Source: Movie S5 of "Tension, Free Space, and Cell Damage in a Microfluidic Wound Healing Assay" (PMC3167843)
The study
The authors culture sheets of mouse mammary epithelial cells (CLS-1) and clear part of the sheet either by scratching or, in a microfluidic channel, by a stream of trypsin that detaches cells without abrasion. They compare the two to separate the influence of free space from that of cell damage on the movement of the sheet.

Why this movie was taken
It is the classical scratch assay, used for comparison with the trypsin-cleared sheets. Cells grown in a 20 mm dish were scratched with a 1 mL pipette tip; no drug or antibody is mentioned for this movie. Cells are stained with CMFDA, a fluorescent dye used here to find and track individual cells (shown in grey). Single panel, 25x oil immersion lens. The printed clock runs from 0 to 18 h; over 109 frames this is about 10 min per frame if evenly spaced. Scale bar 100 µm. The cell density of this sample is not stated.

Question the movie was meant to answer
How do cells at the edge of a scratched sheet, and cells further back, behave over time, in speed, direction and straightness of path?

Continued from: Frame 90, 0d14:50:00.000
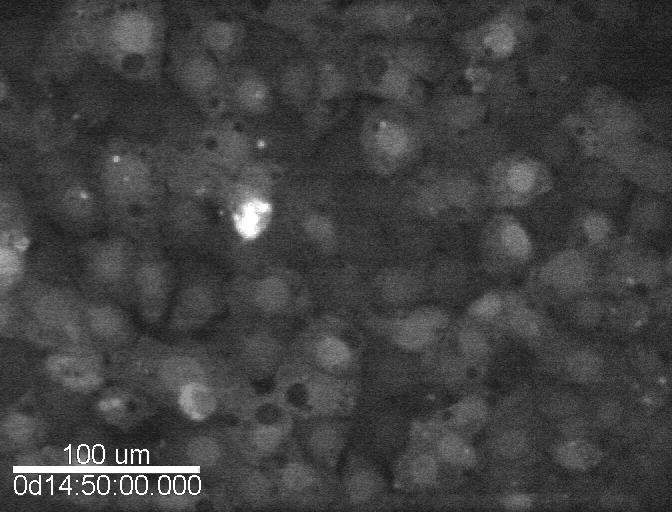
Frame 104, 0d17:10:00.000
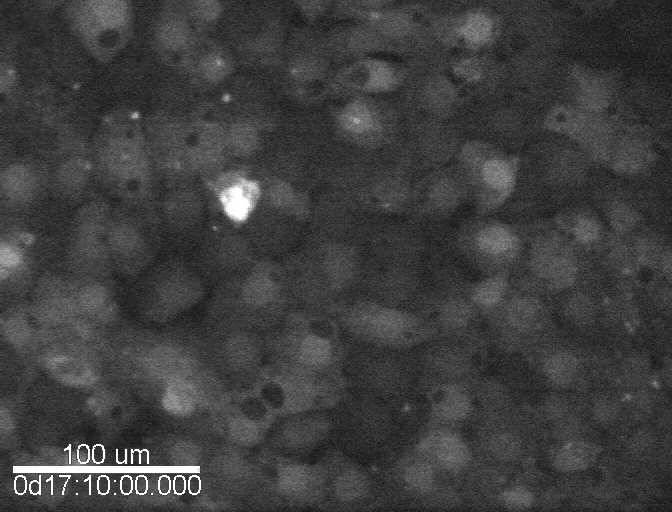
The sheet is still moving outward but slowly, and cells that were once near the border have slowed more than those behind them. Over 140 minutes the large stained cell moved about 18-20 µm (8-9 µm/h, down from 15) and tapered at the rear around its vacuole. Two smaller cells behind it covered about 24-26 µm, several cells farther inside 9-20 µm, and the deepest about 2 µm. The true front is out of view, so the cause is a guess: cells ahead may have met the opposite side and be packing together, or injury signals may have faded.

The brightest cell moved about 12 µm, mostly after 16:00. The next stained cell behind it covered about 26 µm and had nearly reached it by 17:10, again showing weak following by the brightest cell.

Local strain continues. A dark gap beside a lower cell widened around 16:20-16:30, then narrowed somewhat. The bright rounded cell moved about 8 µm and stayed compact without dividing, which argues against mitosis. A vacuolated inner cell rounded up by 16:20-16:50, then stretched into a lens between dark seams by 17:10, extending and contracting like the vacuolated cell earlier.

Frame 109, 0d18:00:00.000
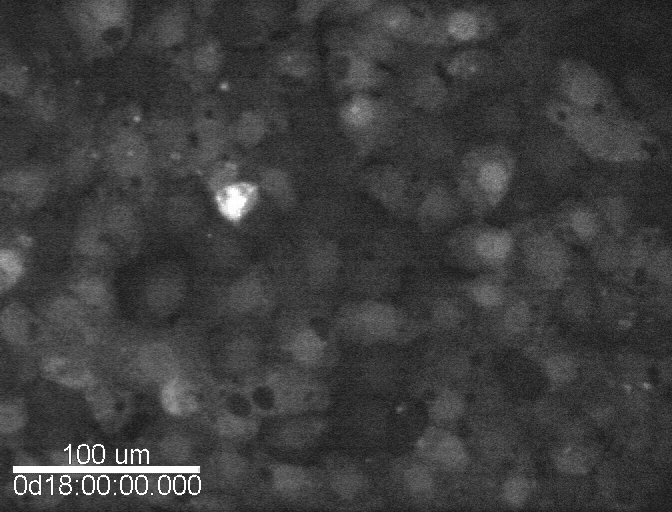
The whole layer has slowed, not only its outer part. Outward speed in the last hour was typically about 3 µm/h, roughly a third of its value at 6:00-8:00. In 50 minutes the large stained cell, now at the limit of the field, made about 1-2 µm net progress; cells behind it mostly moved 2-5 µm, a few 8-10 µm, and the deepest 1-3 µm. Compaction behind a crowded front would explain this, but neither the front nor the opposite wound edge is in view, so closure is a guess.

The brightest cell moved about 2 µm, and the neighbour behind it veered around its side by about 9 µm. From about 17:30 a faint body separated from its edge. This may be the small cell lost there earlier, favouring slipping beneath over engulfment, although a shed cytoplasmic piece is possible. The inner vacuolated cell stretched most around 17:20, then shortened as its vacuole rounded, while the round cell just behind it drew out a rear tail by 18:00, so strain persists and shifts between neighbours.

Over 18 hours, recruitment spread inward with delay, attached cells mostly headed outward, and the detached one wandered before rejoining. The scratch alone cannot separate damage from free space.

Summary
The epithelial sheet crossed its scratch as a coupled layer. Border cells spread thin cytoplasm into free space by 0:40, probably with Rac-driven lamellipodia, and their bodies followed by 1:10. Individual border cells moved about 12-18 µm/h in the first hours and about 9-17 µm/h until 9:00. Recruitment passed inward: tissue 35-65 µm behind the edge nearly matched border speed by 4:40 and tissue 65-95 µm behind by about 5:40, while the deepest stayed slow. Pulling through cadherin contacts would explain this delay, though active crawling by rear cells or a spreading damage signal could too. The margin formed tips and a notch by 6:30, and spreading cytoplasm filled the notch by 9:00. One border cell broke away at 5:20-5:30 without slowing the sheet. A lone cell, perhaps the same one, rejoined the border at about 12:00, and the last enclosed pocket in view closed by 13:20. The layer's typical outward speed was about 8 µm/h from 2:00 to 10:00, 4-6 from 10:00 to 17:00 and under 3 in the last hour. The front had left view by then, so whether the wound closed is unknown.

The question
Largely answered for the first 10 hours. Tissue within 65 µm of the original edge moved about 10-11 µm/h with straight paths (net distance over path 0.92 at 50-minute steps), heading within about 15° of the outward direction. Tissue 95-125 µm back moved about 6 µm/h (0.82), and deeper tissue 4-5 µm/h (0.45-0.60, partly tracking noise). The vacuolated border cell moved about 155 µm between 0:00 and 11:30, nearly straight (0.98). The 0:00, 3:40, 6:30 and 11:30 frames show this gradient best. Detached cells moved in bursts and turned (5:40, 10:00, 11:30). Focus changed and border cells left the field, so the late comparison is weak. This movie alone cannot separate damage from free space.

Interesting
1. A detached cell met the sheet twice and left (9:00-11:00), then from about 12:00 stayed joined to the upper tip's cell until it left view. Attachment may depend on how far both cells have spread, or on cadherin levels at the contact. Confidence is high for the behaviour, low for the cause. In the E-cadherin-blocked scratch (Movie S7) many border cells scatter, which fits a role for cadherin. Membrane and E-cadherin reporters would test this.

2. Dark slits between lower cells opened and closed, reaching about 50 µm at 12:50 and largely closing by 13:30. The sheet may relieve uneven strain by reversible separation. Confidence is moderate, since overlap or a vacuole could look similar. Confocal membrane imaging with traction force microscopy, and myosin inhibition, would test it.

3. Round dye-free spaces persisted in or beside many cells, far from the wound and still at 18:00, and the vacuolated cell's changed shape as it stretched. Similar spaces are present in the trypsin-cleared sheet at its first frame (Movie S4), so scratching is not needed for them. They may be vacuoles or intracellular lumina that deform with the cell. Confidence is moderate that they are vacuole-like, low for lumina. Dextran uptake and apical-marker staining would distinguish them.

